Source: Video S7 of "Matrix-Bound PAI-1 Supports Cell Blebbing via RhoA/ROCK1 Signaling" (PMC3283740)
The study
The authors culture SW620 human colorectal cancer cells in serum-free medium on glass coated with a single protein, either PAI-1 (plasminogen activator inhibitor type-1, found in the surroundings of aggressive tumours) or collagen, and examine cell morphology, signalling and movement. They sort cells by eye into three classes: spindle-shaped, blebbing and round.

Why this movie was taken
It follows individual living cells over time on glass coated with PAI-1 14-1b, a long-lasting active mutant of PAI-1, to complement counts made on fixed cells. No inhibitor or antibody is mentioned for this recording. It is a single greyscale panel of transmitted light (the methods say phase contrast; the frames have a shadowed relief look), with no fluorescent marker. The recording is described as 7 h after seeding, at 37°C, with one image every 2 min; the file has 111 frames. No clock is printed. Scale bar (bottom right) 10 µm.

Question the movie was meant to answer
What do the outline and surface of individual cells on this coating do over time, and do all the cells in the field behave alike?

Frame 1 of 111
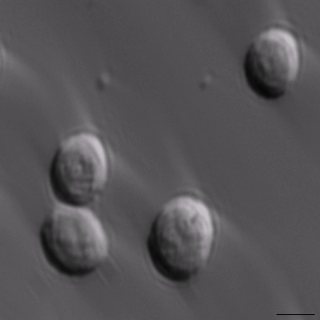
SW620 cells come from a lymph-node metastasis of colorectal cancer, and here they must settle on glass that offers one protein, a stabilised active PAI-1, without serum adhesion proteins. PAI-1 inhibits the proteases uPA and tPA. In other systems it also engages receptors such as LRP1 and alters uPAR- and integrin-dependent attachment, so this coating could both hold cells and signal to them. Beneath each membrane, an actomyosin cortex sets the shape. If Rac-driven actin polymerisation and firm adhesion dominate, a cell spreads or elongates; if Rho/ROCK-driven contraction dominates, cytoplasmic pressure can push membrane off the cortex as blebs, which actin and myosin then rebuild and retract. The recording tests which behaviour each cell adopts, and whether it persists.

About 7 h after seeding, the four cells in view remain compact, roughly 14–17 by 18–22 µm, with steep relief shading that suggests tall, poorly spread bodies. None shows a lamellipodium or spindle-like extension. Their contours are mostly smooth; the upper cell of the touching pair has a small irregularity near the contact, possibly a tiny protrusion. That pair could be recent daughters or simply adherent neighbours. All look closest to the round class, but a single frame cannot exclude blebbing, which is defined by cycles of expansion and retraction.

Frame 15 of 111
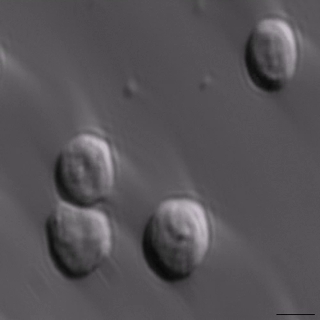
The cells keep a round, contractile form over these 28 minutes, but their cortex is restless. The lower cell of the pair shows it best: its free margin becomes scalloped, with knobs of about 1–2 µm, then is smoother by frame 15, leaving a more angular body. The upper cell also changes contour near the contact. Small blebs pushed out where membrane briefly loosens from the actomyosin cortex would explain this, though small ruffles or filopodia could look similar, and blebs often live only a minute or two, so single cycles are hard to follow here.

The touching cells stay together and shift jointly by about 1–2 µm, while the large single cell shifts slightly the other way. The distant cell moves about 2–3 µm, mostly late in the interval, and narrows slightly. Because these directions differ, stage drift alone cannot explain them; weakly anchored bodies rocking or creeping would. No cell spreads or extends a spindle-like process, so adhesion probably remains limited.

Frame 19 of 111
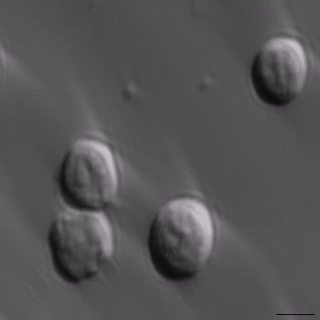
The lower cell of the pair starts another bout of cortical remodelling, which supports a persistently restless margin. Its free edge is smooth at first, becomes notched within 2–4 minutes, then carries several knobs of about 1–2 µm that change position and are still there at the end. Repeated local detachment and recapture of membrane by a contractile cortex would produce this, though short ruffles remain possible at 2-min sampling. Its partner briefly pushes out a small point beside the contact, which then shrinks.

The distant cell behaves differently: it travels about 4–5 µm in 8 minutes, slowing in the last step, and becomes shorter and slightly wider while its outline stays smooth. Debris on the glass barely moves, so this is real displacement. With no visible leading lamella, release of a weak attachment followed by rolling or sliding is as plausible as active crawling. The large single cell stays smooth, shifting only 1–2 µm as its interior relief rearranges. Cells sharing this coating thus differ in surface activity and mobility, yet none spreads.

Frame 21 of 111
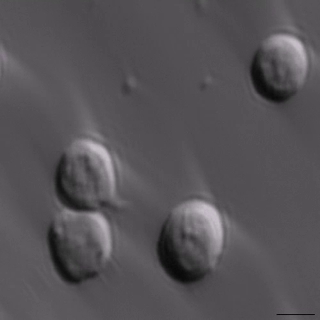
The upper cell of the pair now pushes out a thin, tapering process beside the contact, at the same site as its earlier short-lived point. It grows from a faint nub to about 3–4 µm, mostly in the last 2 minutes. The cell body shifts about 1 µm the opposite way, but the tip itself advances, so this is more than a tether left behind. The taper fits an actin-supported protrusion better than a rounded, pressure-driven bleb, though nothing here labels actin. The same site protruding again suggests a locally weakened or polarised cortex.

The lower cell meanwhile smooths most of its knobs within 2 minutes and keeps one notch, as if its cortex is being pulled back in.

The large single cell, quiet until now, jumps about 2 µm and then slows. Its outline stays smooth and its internal relief changes, so slipping or rolling on weak adhesion is likely. The distant cell drifts only about 1 µm.

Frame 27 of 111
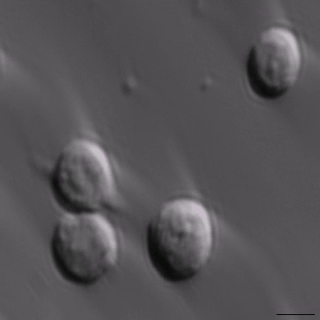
The upper cell of the pair is now probing on two sides, the first hint that its cortex may be organising along an axis. The process beside the contact was not stable: it shrank to a stub within 2 minutes, stayed short, then regrew over the last 4 minutes as a broader-based taper that draws the cell margin out with it. A second thin process, faint and about 5–6 µm long, appears on the opposite flank in the last 4 minutes. Local actin assembly probably drives both, since pressure-driven blebs would be rounder, but the body still has not elongated into a spindle.

Its partner goes the other way, losing its angular outline and last notches to become nearly round, as expected if the cortex has re-formed under even tension.

The large cell stays put until about halfway, then moves roughly 3–4 µm toward the pair without an obvious protrusion, again suggesting weak grip. The distant cell drifts about 2 µm and narrows slightly.

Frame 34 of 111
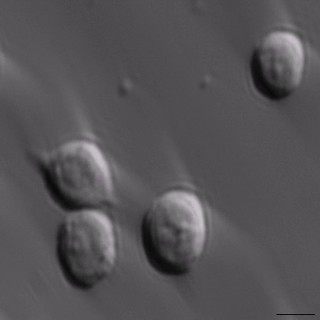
The upper cell of the pair is consolidating one of its two protrusions, so its asymmetry now outlasts a single probing cycle. Over about 14 minutes the thin process on its outer flank thickens at the base into a broad cone, drawing the cell margin out with it, while the process beside the contact shortens by roughly 2–3 µm to a small point. The body becomes lemon-shaped. Actin assembly, probably with some grip on the coating at the cone, would explain this better than a bleb, which would be rounder and shorter-lived. Whether it becomes a spindle is still open.

The lower cell's rounding was only a pause: within 2–4 minutes its free margin is angular and knobbed again, then smooths mostly as the body lengthens by about 2 µm away from its partner, keeping small notches. Its cortex thus keeps cycling.

The large cell slides another 2–3 µm toward the pair while its interior relief rearranges and its outline stays smooth. The distant cell shifts only about 1 µm, no more than a loose particle nearby.

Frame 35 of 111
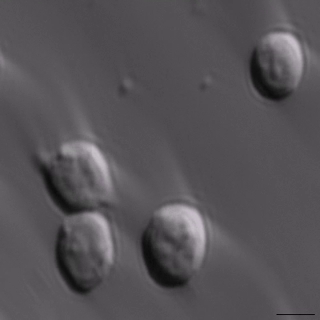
The upper cell's cone proves less stable than my last note implied, at its base more than at its tip. Within 2 minutes a sharp notch with a small knob opens between cone and body, so the lemon-shaped outline becomes ragged, while the cone's faint end draws back by about 1 µm at most and its denser part stays in place. Local cortical contraction or folding behind a tip that still holds would probably do this. The knob could be a bleb or a membrane fold, which one frame cannot settle. The stub beside the contact persists.

The large cell makes its fastest step so far, about 3 µm in 2 minutes along its long axis and no longer toward the pair, while loose particles stay put. It keeps its size, gains only a slight angular shoulder and shows no leading protrusion, so sudden slipping or rolling on weak attachments seems likelier than crawling.

The lower cell lengthens slightly as its free end tapers and most notches flatten, continuing its cortical cycling. The distant cell barely changes.

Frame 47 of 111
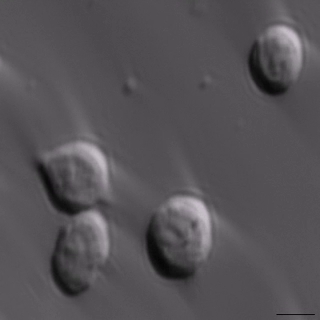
The upper cell of the pair mends its outer cone within about 4 minutes, so the notch I described was a brief setback. The knob disappears too, and the tip then stays near the same place while the margin fills in behind it, leaving a teardrop outline. This suggests some local grip or a persistent actin-assembly site, although the body has not become a spindle. The point beside the contact regrows briefly, then shortens again.

The lower cell keeps touching its partner as it lengthens by roughly 1–2 µm, tilts and narrows slightly. Its free flank soon produces a small pointed projection, then stays notched with a faint thin process. Local cortical contraction with short-lived actin protrusions would fit, but blebbing could contribute.

The large cell briefly broadens and backs up, then moves about 2 µm the other way mostly in the last 4 minutes, without an obvious protrusion; this again favours loosely held rocking. The distant cell drifts gradually by about 2 µm and remains smooth.

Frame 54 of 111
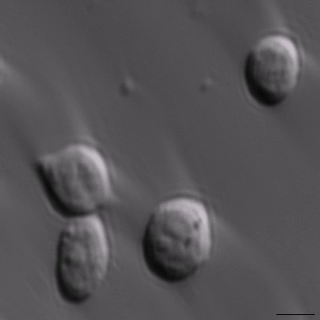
The pair now shows two ways of departing from roundness without fully spreading. The upper cell holds its outer cone: the tip stays in nearly the same place through the 14 minutes while the body settles about 1 µm toward its partner and the margin behind the tip becomes concave. A held tip under a contracting cortex would do this, so the local grip I proposed gains some support. Beside the contact, a small point lengthens again by about 1–2 µm.

The lower cell straightens and narrows by about 1 µm while keeping its contact, and its free end shifts roughly 2 µm away. Small knobs come and go along its flanks, so its cortex stays restless even as its body becomes more oblong; no tapered process marks it as a spindle.

The distant cell sits nearly still for 10 minutes, then moves about 3 µm within 4, with a smooth outline. This stop-and-go again fits weak attachments giving way. The large cell shifts only about 1 µm, briefly gaining an angular corner as its interior rearranges.

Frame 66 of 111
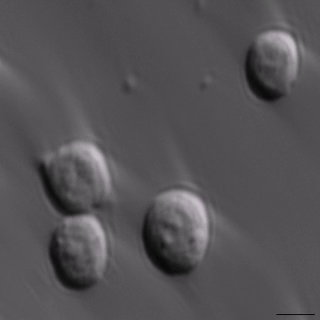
The lower cell of the pair gives up its oblong shape, so the lengthening I described was not a commitment to a spindle. Over about 20 minutes its free end draws steadily toward its partner, then stops. The cell becomes roughly 3 µm shorter and 1–2 µm broader, while the contact holds. Cortical contraction with little grip at the free end would explain this, although tilting of a tall body could contribute. Small knobs and notches still come and go on its flanks, especially near the free end, so cortical remodelling continues.

The upper cell keeps its outer cone anchored in nearly the same place, though it looks blunter at the end with a slight notch behind it. The point beside the contact also shortens slightly.

The large cell barely travels, yet dark granules inside it shift round toward its lower side. This suggests the body turns in place, supporting loose attachment, although cytoplasmic flow or focus changes could also move them. Its surface is not wholly quiet: at frame 64 a shallow step at the shoulder nearest the pair and a ledge low on the opposite flank appear and are gone within 2–4 minutes. The distant cell stays essentially still and mostly smooth, with only a faint ledge low on one flank at the end.

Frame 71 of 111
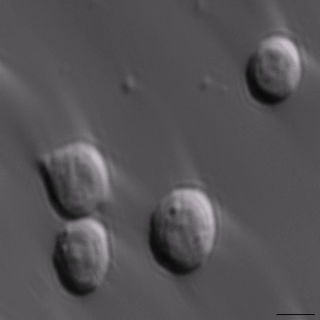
The large cell now reworks its interior and its surface together, and this weakens my earlier reading that the whole body turns. One granule, if it is the same one throughout, travels about 9 µm along the flank facing the pair within roughly 6 minutes, while the granule on the opposite side stays almost in place; a flat, rigid rotation would carry both. As that granule nears the shoulder closest to the pair, at frame 68, the shoulder steps sharply inward and leaves a rounded cap toward the distant cell. The step persists to the end of the interval with the granule lying just beside it. Local contraction or folding of the cortex, dragging the organelle along, would link the two events; organelle transport, internal flow or tilting of a tall body could also move the granule. The cell itself hardly travels until the last 2 minutes, when it shifts about 1 µm away from the pair.

The upper cell of the pair repairs the blunted cone within 2–4 minutes: the notch behind it fills in and the tip sharpens at the same site, supporting a persistent anchor. The point beside the contact shortens.

Its partner lengthens and narrows by about 1 µm over 4 minutes, then partly recoils, so its contraction remains reversible; the contact holds. The distant cell stays mostly smooth and shifts about 1–2 µm.

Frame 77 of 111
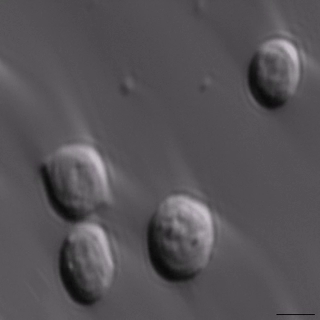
The upper cell of the pair shifts its asymmetry back toward its second site. Its outer cone blunts to a corner and the tip withdraws by about 1–2 µm, so the grip I proposed there is probably weaker than I thought. Meanwhile the point beside the contact sharpens again by 1–2 µm, as if local actin assembly has resumed there.

Its partner lengthens by 1–2 µm, mostly in the first 2 minutes. Knobs roughen its free end for about 4 minutes, then mostly flatten into an oval with a faint angular shoulder. That is another reversible cortical cycle, not spindle formation, and the contact holds, though perhaps only narrowly.

The large cell undoes its surface change: the step at its shoulder dwindles to a small knob within 2–4 minutes and is nearly smooth by 6. As it fills in, the granule on the flank facing the pair appears to reverse, retracing about 6–7 µm in 8 minutes while the opposite one stays nearly fixed. The body itself shifts only about 2 µm. Cortical relaxation carrying the organelle back, or reversible transport or internal flow, fits better than rigid rotation, if this is the same granule. The distant cell shifts about 1 µm and narrows slightly, still smooth.

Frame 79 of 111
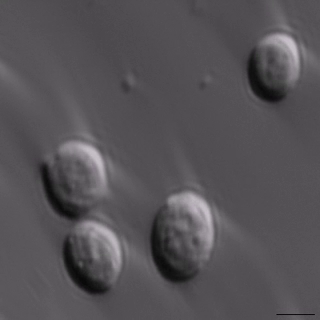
The lower cell of the pair swings about 2 µm sideways, toward the large cell, in the last 2 minutes, and also shortens by about 2 µm and widens by about 1 µm, losing its angular shoulder. A poorly held free end pulled in by cortical contraction and pivoting about the contact would explain this, another reversible contraction.

The large cell draws in the shoulder nearest the pair again, as it did about 20 minutes ago. A sharp step reappears there, leaving a rounded cap toward the distant cell, and the body narrows by about 1 µm. The cap end advances by roughly 2 µm, but most of that is the whole body shifting the same way; the cell lengthens by only about 0.5 µm. Recurrent folding or contraction at this shoulder, or tilting, therefore fits better than a bleb inflating the end, though a small bleb is not excluded.

The upper cell rounds up. A notch reopens behind its outer tip and the point beside the contact largely smooths away. The tip stays nearly in place as the body draws off, so some grip there seems likely after all. The distant cell stays smooth, and part of its 1–2 µm shift is shared by loose particles.

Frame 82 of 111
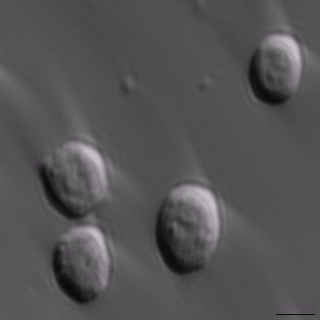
The pair's contact gives way to a narrow link at most. The lower cell sits almost still for 4 minutes, then within 2 minutes jumps about 3 µm sideways, undoing its swing toward the large cell, and slightly away from its partner, leaving a gap of roughly 2 µm crossed only by a faint strand. Its partner barely moves, so sudden release of a weak junction or foothold fits better than steady crawling. The strand could be a membrane tether or a small protrusion. The moving cell also lengthens by about 1 µm and becomes angular and finely notched along one flank, so its cortex reshapes during the jump.

The large cell loses its sharp shoulder step within 2 minutes as its body slips back about 1.5 µm. The shared movement makes rocking or a fold likelier than a retracting bleb. It then moves about 3–4 µm toward the distant cell, its trailing end briefly pointed before blunting, as a momentarily held rear would look.

The upper cell keeps its outer tip, while small knobs roughen the notch behind it. The distant cell stays smooth and shifts less than 1 µm.

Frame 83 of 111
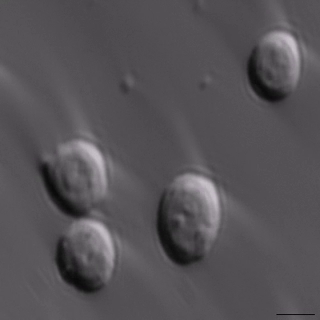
The lower cell of the pair springs back toward its partner, so the separation I described was not a lasting release. In 2 minutes it moves roughly 2–2.5 µm, closing most or all of the gap, and becomes about 1 µm shorter and slightly wider. It is rounder but not smooth: a notch indents the flank facing away from the large cell. Cortical contraction, perhaps with recoil of the strand between the cells as a tether, would explain this; rocking on a remaining foothold is also possible.

The upper cell's outer tip now stands out as a small horn beside a deep, sharp notch. The tip pushes outward by about 1 µm as the margin beside it draws in, so renewed actin assembly at this site, set against a contracting cortex, probably sharpens it, although a bleb-like knob could contribute.

The large cell moves another 2.5 µm or so along its long axis, in the same general direction as before, with no leading protrusion and granules shifting in its interior. Loose particles move only about 0.5 µm, so most of this is real displacement. The distant cell stays smooth and shifts about 1 µm, partly shared drift.

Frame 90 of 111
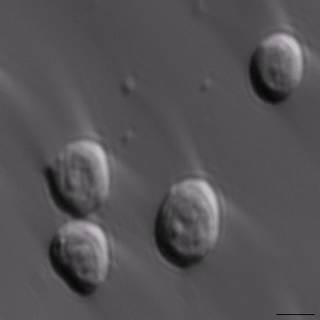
The upper cell of the pair loses the foothold I inferred at its outer tip. The horn blunts and its end slips about 3 µm along the flank toward the partner, partly by frame 87 and then more gradually, while the notch behind it mostly fills in. Shared drift is only about 0.7 µm, so the grip probably loosened as the cortex reabsorbed the protrusion. The tip is better seen as a renewable, short-lived attachment than as a fixed anchor.

Its partner draws about 2 µm toward it by frame 87, mostly in one 2-minute jump that the upper cell partly shares, and slips about 1 µm sideways as it broadens slightly. It settles back within a few minutes, then tapers its free end. A shallow notch comes and goes there, and the cell ends as an angular teardrop still linked to its neighbour, another round of reversible cortical contraction.

The large cell stops travelling beyond about 1 µm, mostly shared drift. A granule and dark streak on its far flank fade while the one facing the pair persists, fitting internal movement or a focus change more than rotation. The distant cell stays smooth, rocking about 1.5 µm and returning.

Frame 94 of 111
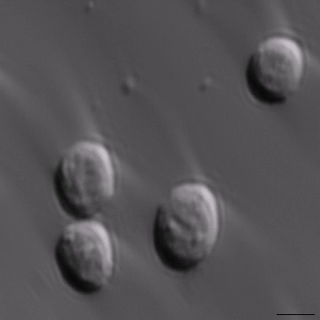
The large cell reworks its own surface again. In the last 2 minutes its end facing the distant cell steps inward at the shoulder nearest the pair, leaving a rounded cap, while an oblique crease crosses its interior. Similar steps appeared earlier at that end, once as the body advanced, but now the body shifts about 1 µm the other way. Local cortical contraction or folding fits better than an expanding bleb, though tilting is possible.

The upper cell of the pair absorbs what remained of its outer horn within about 2–4 minutes and becomes a nearly smooth oval, then shifts about 1 µm in the last 2 minutes. With no held tip left, it has reverted toward the round class. Its partner keeps its teardrop until late, then also rounds into an oval, and their narrow contact holds.

The distant cell shortens and broadens by up to 1 µm and gains a slight angular shoulder. Only faint ledges have interrupted its smooth outline before, so this is probably another mild cortical contraction. Loose particles that remain show almost no net drift.

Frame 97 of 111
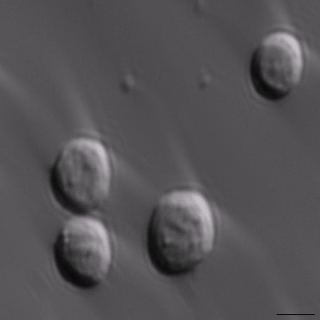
The large cell reverses its surface remodelling quickly, which favours a brief fold or contraction over lasting shape change. The step at its shoulder shrinks within 2 minutes and is gone by 4, restoring a broad, rounded end. The oblique interior crease persists after the step has filled in, so the two probably have different causes; the crease could be an organelle boundary or a deeper fold. The cell also moves about 2–2.5 µm away from the distant cell while loose particles shift less than 1 µm the opposite way. No leading protrusion appears, so weakly held slipping or rocking remains likely. In the last 2 minutes a small ledge forms low on its flank away from the pair, suggesting that remodelling may move to another site.

The pair stays oval and in contact, moving mostly with shared drift, so neither cell renews a sustained protrusion. The distant cell loses its slight shoulder and narrows by about 1 µm, so its earlier broadening was also reversible, through either cortical relaxation or tilting.

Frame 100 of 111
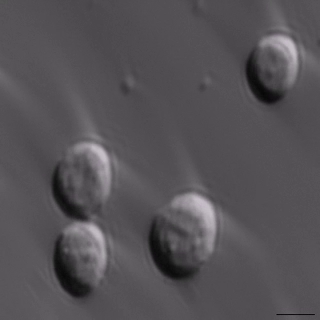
The large cell draws in the shoulder nearest the pair yet again, at least the fourth such episode, so this part of its cortex seems prone to repeated contraction or folding. The shoulder draws in progressively over about 4 minutes, leaving an oblique flank and a narrower rounded cap toward the distant cell. The interior crease persists and becomes longer and sharper beside it, so I was too quick to separate the two; a fold could link them, though tilting of the body could too. The ledge on its opposite flank becomes a tiny notch or knob within 2 minutes, then smooths out, so remodelling did not relocate there. Net travel is only about 1 µm.

The pair's lower cell lengthens and narrows by about 1 µm, its free end moving roughly 2 µm away from its partner while their narrow contact holds, another small, potentially reversible change. The upper cell stays oval without protrusions. The distant cell shifts about 1.5 µm, smooth throughout, with loose particles accounting for only about a third of that.

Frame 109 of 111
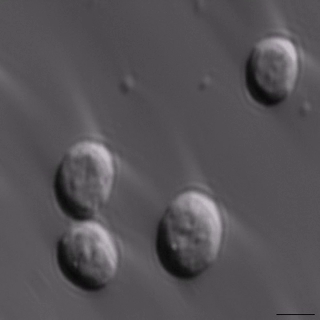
The pair's lower cell runs one more full shape cycle, so its lengthening was again reversible. Over the first 10 minutes or so, its flank facing the large cell becomes angular, with a tiny knob near the free end. By frames 106-107 the free end has swung toward the large cell, leaving a tilted, straight-sided oval. It then shortens by about 2-2.5 µm within 4 minutes, ending broad and smooth while its contact holds. Cortical contraction pulling in a poorly held end, pivoting about the junction, would explain this; tilting could add to it.

The large cell's shoulder fills in within 2 minutes, looks slightly angular again at frame 103, then rounds out. Its crease fades by about frames 103-105, so a transient fold is more likely than an organelle boundary. From frame 103 it shifts about 2.5 µm away from the pair, without a protrusion, while the settled particles stay put.

The upper and distant cells remain smooth ovals and move less than 1 µm. All four are still unspread, and none has become a spindle.

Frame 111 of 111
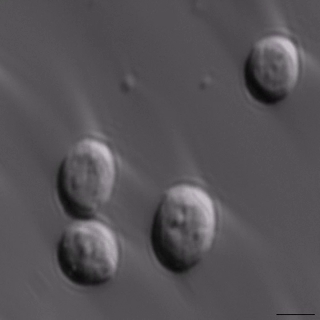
The large cell reverses its last excursion, moving about 2 µm back toward the pair and the distant cell over 4 minutes, while the settled particles shift only about 0.3 µm. It extends no leading protrusion, but a small ledge appears low on its flank away from the pair and persists for both frames, while its interior granules rearrange. Cortical contraction or folding in a weakly held, rocking body would fit. The pair's lower cell shortens by about another 1 µm to become nearly round, with a slight corner at its free end, so its contraction continues. The upper cell narrows by about 0.5 µm; the distant cell barely changes.

Over about 3.7 h, no cell here spreads or becomes a lasting spindle. The pair and large cell repeatedly remodel their surfaces to different degrees, while the distant cell stays mostly smooth and round. Contractile cortices with limited grip probably explain this diversity, but without a collagen comparison or molecular markers, this recording cannot assign it to PAI-1 signalling.

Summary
These SW620 cells behave as contractile bodies with limited grip on the PAI-1 coating: their cortices repeatedly deform and recover, yet none flattens or extends a lamellipodium in about 3.7 h. Actomyosin tension balanced against local actin assembly and weak adhesion would probably produce this.

In the pair, the lower cell forms and smooths knobs of 1-2 µm from the first half hour, then repeatedly lengthens and shortens. It swings toward the large cell at about 156 min, jumps some 3 µm back and off its partner at about 162 min, and by 164 min has largely closed the gap. The upper cell extends a process beside the contact at about 40 min, then builds an outer cone by 66 min. That cone is notched, blunted and rebuilt near the same site, weakens by 178 min and is gone by about 186 min, leaving an oval.

The large cell slides or rocks and, from about 134 min, folds one shoulder in and out at least four times. The distant cell moves in steps but stays mostly smooth. All four end compact and round or oval.

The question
The movie answers this partly. It shows clearly that the cells do not behave alike. The distant cell remains essentially round and smooth; the lower cell of the pair has a restless, knobbed margin (frames 15-19, 77); the upper cell holds a tapered process for much of the recording (frames 34, 71) but reverts to an oval (frames 94-111); the large cell remodels its shoulder in the second half (frames 68-72, 79, 94, 100). Individual cells therefore change appearance over time, and none becomes a lasting spindle.

The study's other recordings on this coating give a yardstick. At the same 2-min interval, blebbing cells there (Video S1, 3 h; one cell in Video S8, 16 h) carry many rounded knobs around the margin in most or every frame. No cell here looks like that, so the lower cell shows at most sparse, intermittent blebbing, and its single cycles, which in other cells last 1-2 min (PMC4632591), are not resolved. In Video S8 a round cell passes through a lemon shape like this upper cell's and stretches into a stable spindle; here the change stalls and reverses. Four cells, with no collagen control, cannot establish class frequencies or an effect of PAI-1.

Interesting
First, the upper cell protrudes repeatedly at two sites, one beside its neighbour and one on its opposite flank. This could be an aborted start toward a spindle, with a cortical memory or local adhesion that survives retraction. I am confident of the recurrence, unsure of the cause. Imaging LifeAct with paxillin, and interference reflection for contact with the glass, would test it.

Second, cells move in bursts of 2-5 µm without a visible leading protrusion (frames 15-19, 35, 82-83). Weak bonds may rupture and reform, so the cells slip or rock rather than crawl. In other cells PAI-1 can detach integrins and dissolve focal adhesions (PMC3151495), but nothing here reports that. I am fairly sure the displacement is real, since loose particles often move less, but thermal or fluid forces remain possible. Gentle flow, traction microscopy and LRP1 or uPAR blockade could separate these.

Third, a granule in the large cell appears to travel along one flank as the shoulder there steps in, and to retrace its path as the step fills (frames 66-77), while another stays put. Local cortical contraction dragging an organelle would link the two; transport or internal flow is also possible. Confidence is low to moderate because identity and focus are uncertain. Faster z-stacks with labelled organelles and myosin, plus nocodazole or blebbistatin, would test it.

